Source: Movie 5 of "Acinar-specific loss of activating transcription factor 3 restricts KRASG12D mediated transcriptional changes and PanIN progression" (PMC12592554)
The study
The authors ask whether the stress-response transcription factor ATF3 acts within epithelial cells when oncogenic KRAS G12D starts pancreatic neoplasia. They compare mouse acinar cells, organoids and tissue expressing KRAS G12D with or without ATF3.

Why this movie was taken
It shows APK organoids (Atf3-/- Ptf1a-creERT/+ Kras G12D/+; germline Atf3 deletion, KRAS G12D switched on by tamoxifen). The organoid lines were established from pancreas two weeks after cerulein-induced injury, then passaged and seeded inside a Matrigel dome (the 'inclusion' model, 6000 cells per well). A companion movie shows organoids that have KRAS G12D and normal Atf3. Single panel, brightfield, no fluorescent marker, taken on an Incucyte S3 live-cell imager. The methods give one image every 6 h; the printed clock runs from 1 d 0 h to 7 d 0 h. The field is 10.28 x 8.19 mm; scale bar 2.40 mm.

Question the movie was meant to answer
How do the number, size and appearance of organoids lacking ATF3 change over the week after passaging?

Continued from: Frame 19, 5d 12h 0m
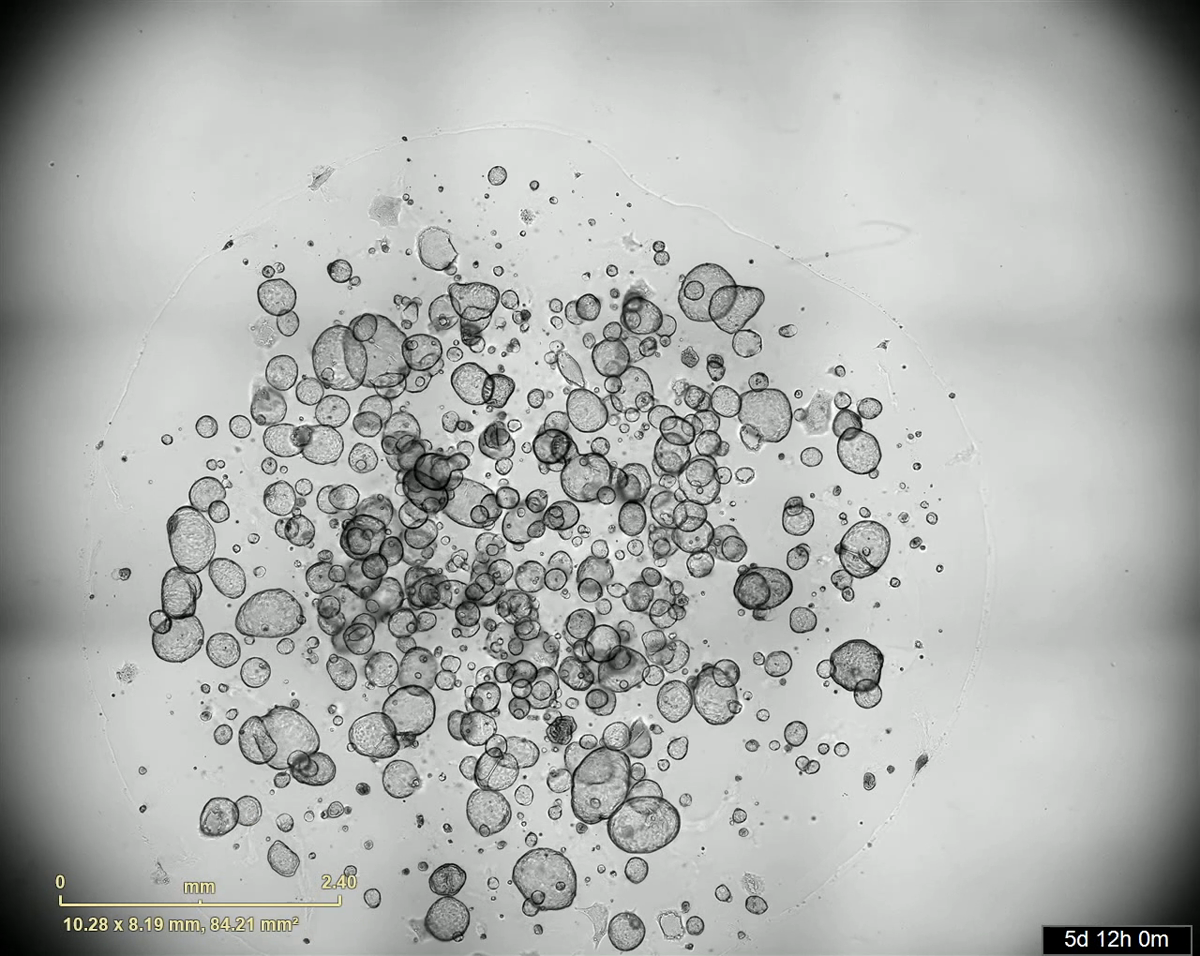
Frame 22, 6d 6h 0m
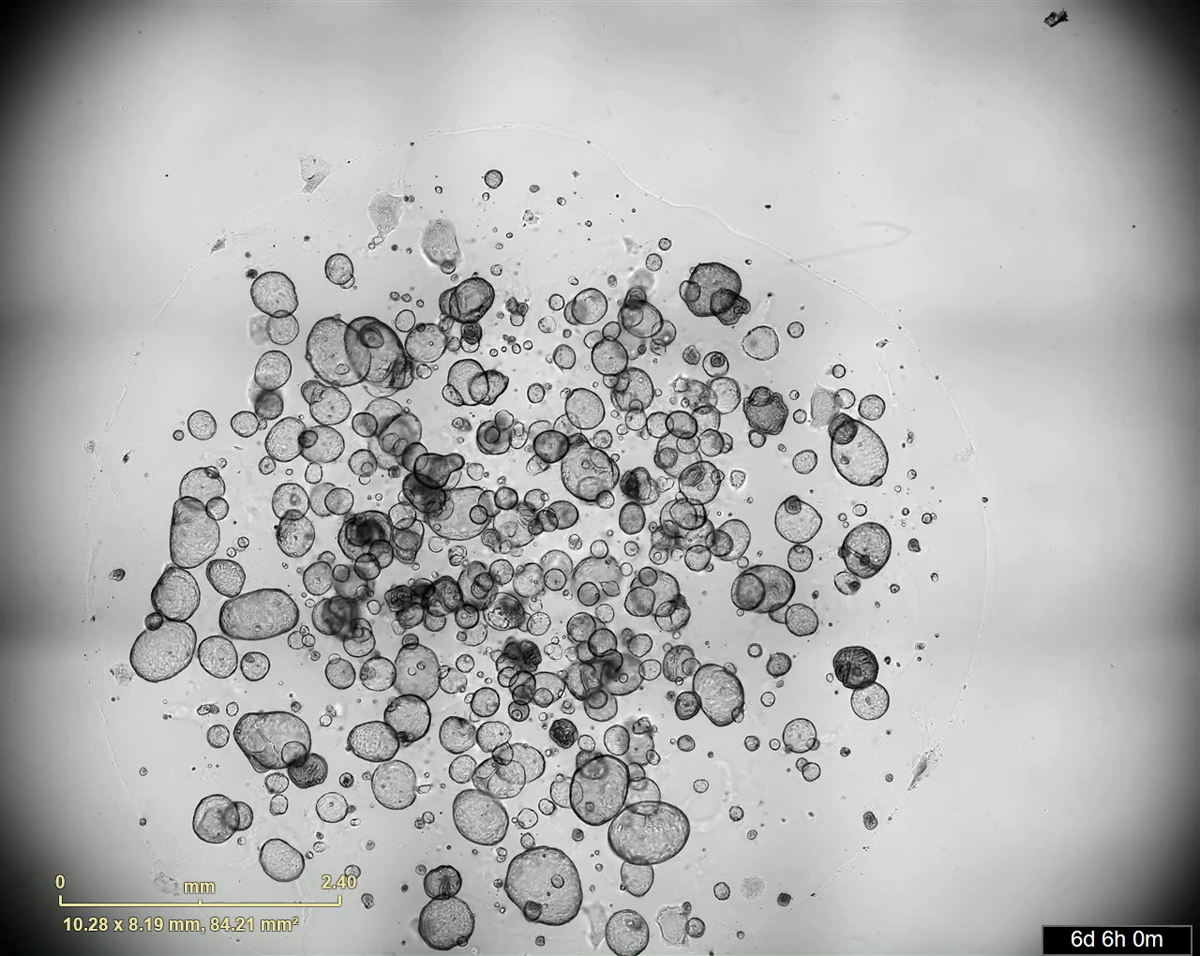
The ATF3-null KRAS G12D epithelium is now split between continued expansion and a growing share of cysts losing fluid, most obviously among the largest ones and in the crowded core. Many cysts measure about 250–450 µm, and the largest reach about 600–700 µm near the dome's lower edge.

In the upper pair nearer the flank, one member crumples over 12 hours from about 430 µm to a folded, dark body of roughly 300 µm. Its partner inflates from about 490 to 630 µm, then shrinks and darkens within 6 hours. In the same 6 hours, a nearby large cyst wrinkles and one of the other big upper pair creases. Overstretched walls probably leak or tear.

The flank cyst that had refilled contracts again, then partly re-expands within 6 hours, supporting repeated cycling in living epithelium. Its neighbour instead stays collapsed, shrinking and darkening for 18 hours. That cyst may be dying or unable to reseal, so recovery is not universal, though brightfield cannot prove death.

The sheet at the upper rim keeps spreading outward, and the spindle-shaped body on the lower flank begins to flatten the same way beside a fading gel edge. These cells may be crossing onto bare plastic.

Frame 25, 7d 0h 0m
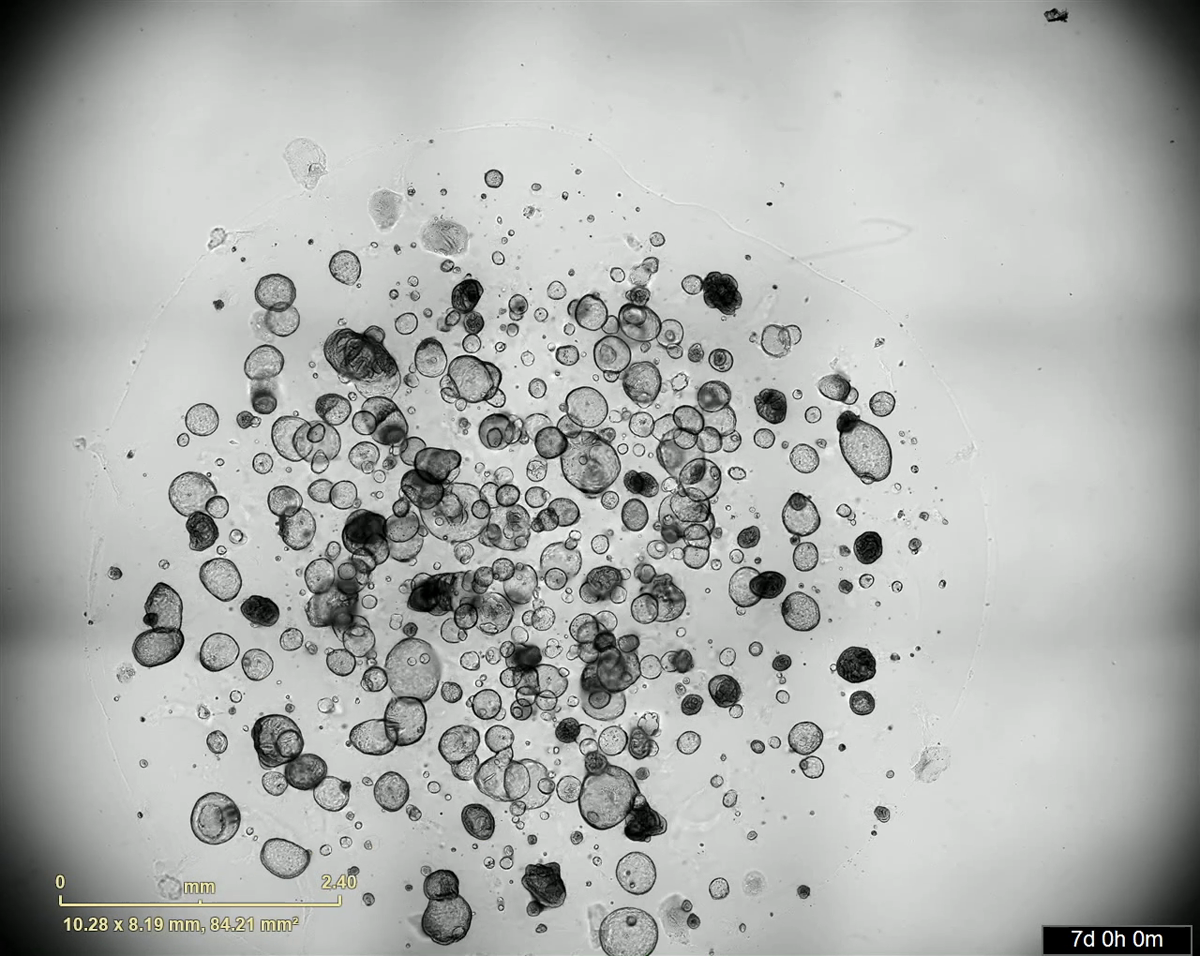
The balance has tipped from expansion to deflation: the largest ATF3-null KRAS G12D cysts lose luminal fluid one after another, so peak size falls from about 600–700 to 500–560 µm. Several fail within single 6-hour steps. A cyst about 660 µm long on the dome's left side crumples first, while both large upper pairs fold further. The giants near the lower edge follow, then another left-flank cyst and the last inflated member of an upper pair in the final 6 hours. Fluid loss explains such speed better than cell loss, and the wall darkens as its cells fold together.

Among cysts still inflated 18 hours earlier, about half of those above 400 µm darken, against fewer than one in ten smaller ones. Higher wall tension at a given pressure is a probable reason. Other pancreas organoids show the reverse, oscillating more often below 400 µm (PMC7903752), so this late failure may not be that ordinary cycle. Nutrient or waste stress could contribute; crowding alone is insufficient, because isolated cysts fail too.

Most collapsed bodies stay dark, although one creased lower-left cyst refills to about 420 µm. Many small and medium cysts remain inflated. The two migrated bodies now form flat sheets roughly 300–450 µm across at or beyond the former gel edge. Without ATF3 this epithelium still grows and forms cysts for days; whether ATF3 alters their number, size or late collapse requires the companion line.

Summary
KRAS G12D pancreatic epithelial cells lacking ATF3 act here mainly as self-inflating cysts. Cells probably divide in a polarised wall and pump fluid into a sealed lumen; size reflects wall growth, secretion and leakage together. At 1 d, hundreds of bodies about 30–60 µm across were scattered through the gel. By 2 d 12 h many were 80–120 µm with clear pale centres, and by 4 d 150–220 µm, the largest reaching 300–370 µm. From the second day a few cells spread as angular patches, probably on the plastic, and at least one repeatedly rounded up again. Others crawled to the dome's edge and became flat sheets.

From about 4 d 18 h, individual cysts crumpled and darkened within 6 h. Some refilled by 5 d 12 h, so collapse was not always death; others stayed dark. The gel or plate was probably disturbed between 4 d 12 h and 4 d 18 h, which may have contributed to the first abrupt changes. Peak size reached about 600–700 µm after 6 d, then fell to 500–560 µm by 7 d as the largest deflated. Many small and medium cysts remained inflated, while other small bodies barely grew throughout.

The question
The movie answers partly. Size is clearest: between 1 d and 5 d 12 h, many organoids widened from 30–60 to 250–400 µm, but growth was so unequal that the median outline only roughly doubled. The area covered by organoids peaked near 6 d and fell by about one sixth by 7 d. Appearance also changes clearly, from small bodies to pale, thin-rimmed cysts (4 d, 5 d 12 h), then to a mixture with dark, folded bodies (7 d). Number is weakly answered: nearly 1,000 outlines at 1 d became fewer than half as many at 7 d, but overlap, attachment and collapse all lower the count without proving death. ATF3 is therefore not strictly required for growth or cyst formation in this established line.

The Atf3-normal companion movie also forms cysts, some of which collapse, and flat patches, so none of these needs ATF3 loss. Its isolated cysts gain volume faster in mid-week (median about 2.2–2.5-fold per 18 h from 2 d 12 h to 5 d 12 h, against about 1.3–1.6-fold here), its covered area still rises at 7 d, and it shows fewer dark bodies. That well holds about half as many organoids at the start and contains air bubbles, so crowding and nutrient use could explain the difference. Replicate lines at matched density are needed before crediting ATF3.

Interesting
1. Some cysts deflate and refill, and late failure falls mainly on the largest. Walls probably leak under tension, then reseal. I am fairly confident of the cycling, less so of the cause. Other pancreas organoids degenerate after about 100 h without fresh medium (PMC7903752), so exhaustion is a serious alternative. Imaging every few minutes with dextran in the medium would reveal leaks; CFTR inhibition or forskolin would test secretion, and a scheduled medium change would test exhaustion. Comparing Atf3-normal cysts of matched size would test whether ATF3 affects wall integrity.

2. Some cells migrate and spread. A spindle-shaped body travels toward the dome's edge at roughly 12 µm per hour, leaving a wake, and by 7 d two flat sheets lie at or just beyond the edge, where the gel outline has faded. Confidence is high for movement and spreading, moderate for attachment to plastic, and low for gel remodelling or a change toward mesenchymal character. Confocal stacks, E-cadherin and vimentin staining, and a protease inhibitor would separate them.

3. Small bodies persist beside giant cysts. They may be arrested, dead, or founded by less proliferative cells. I am confident of the inequality, not its cause. Lineage barcoding, EdU and a live caspase-3/7 reporter, with tracking from single cells, would distinguish these.

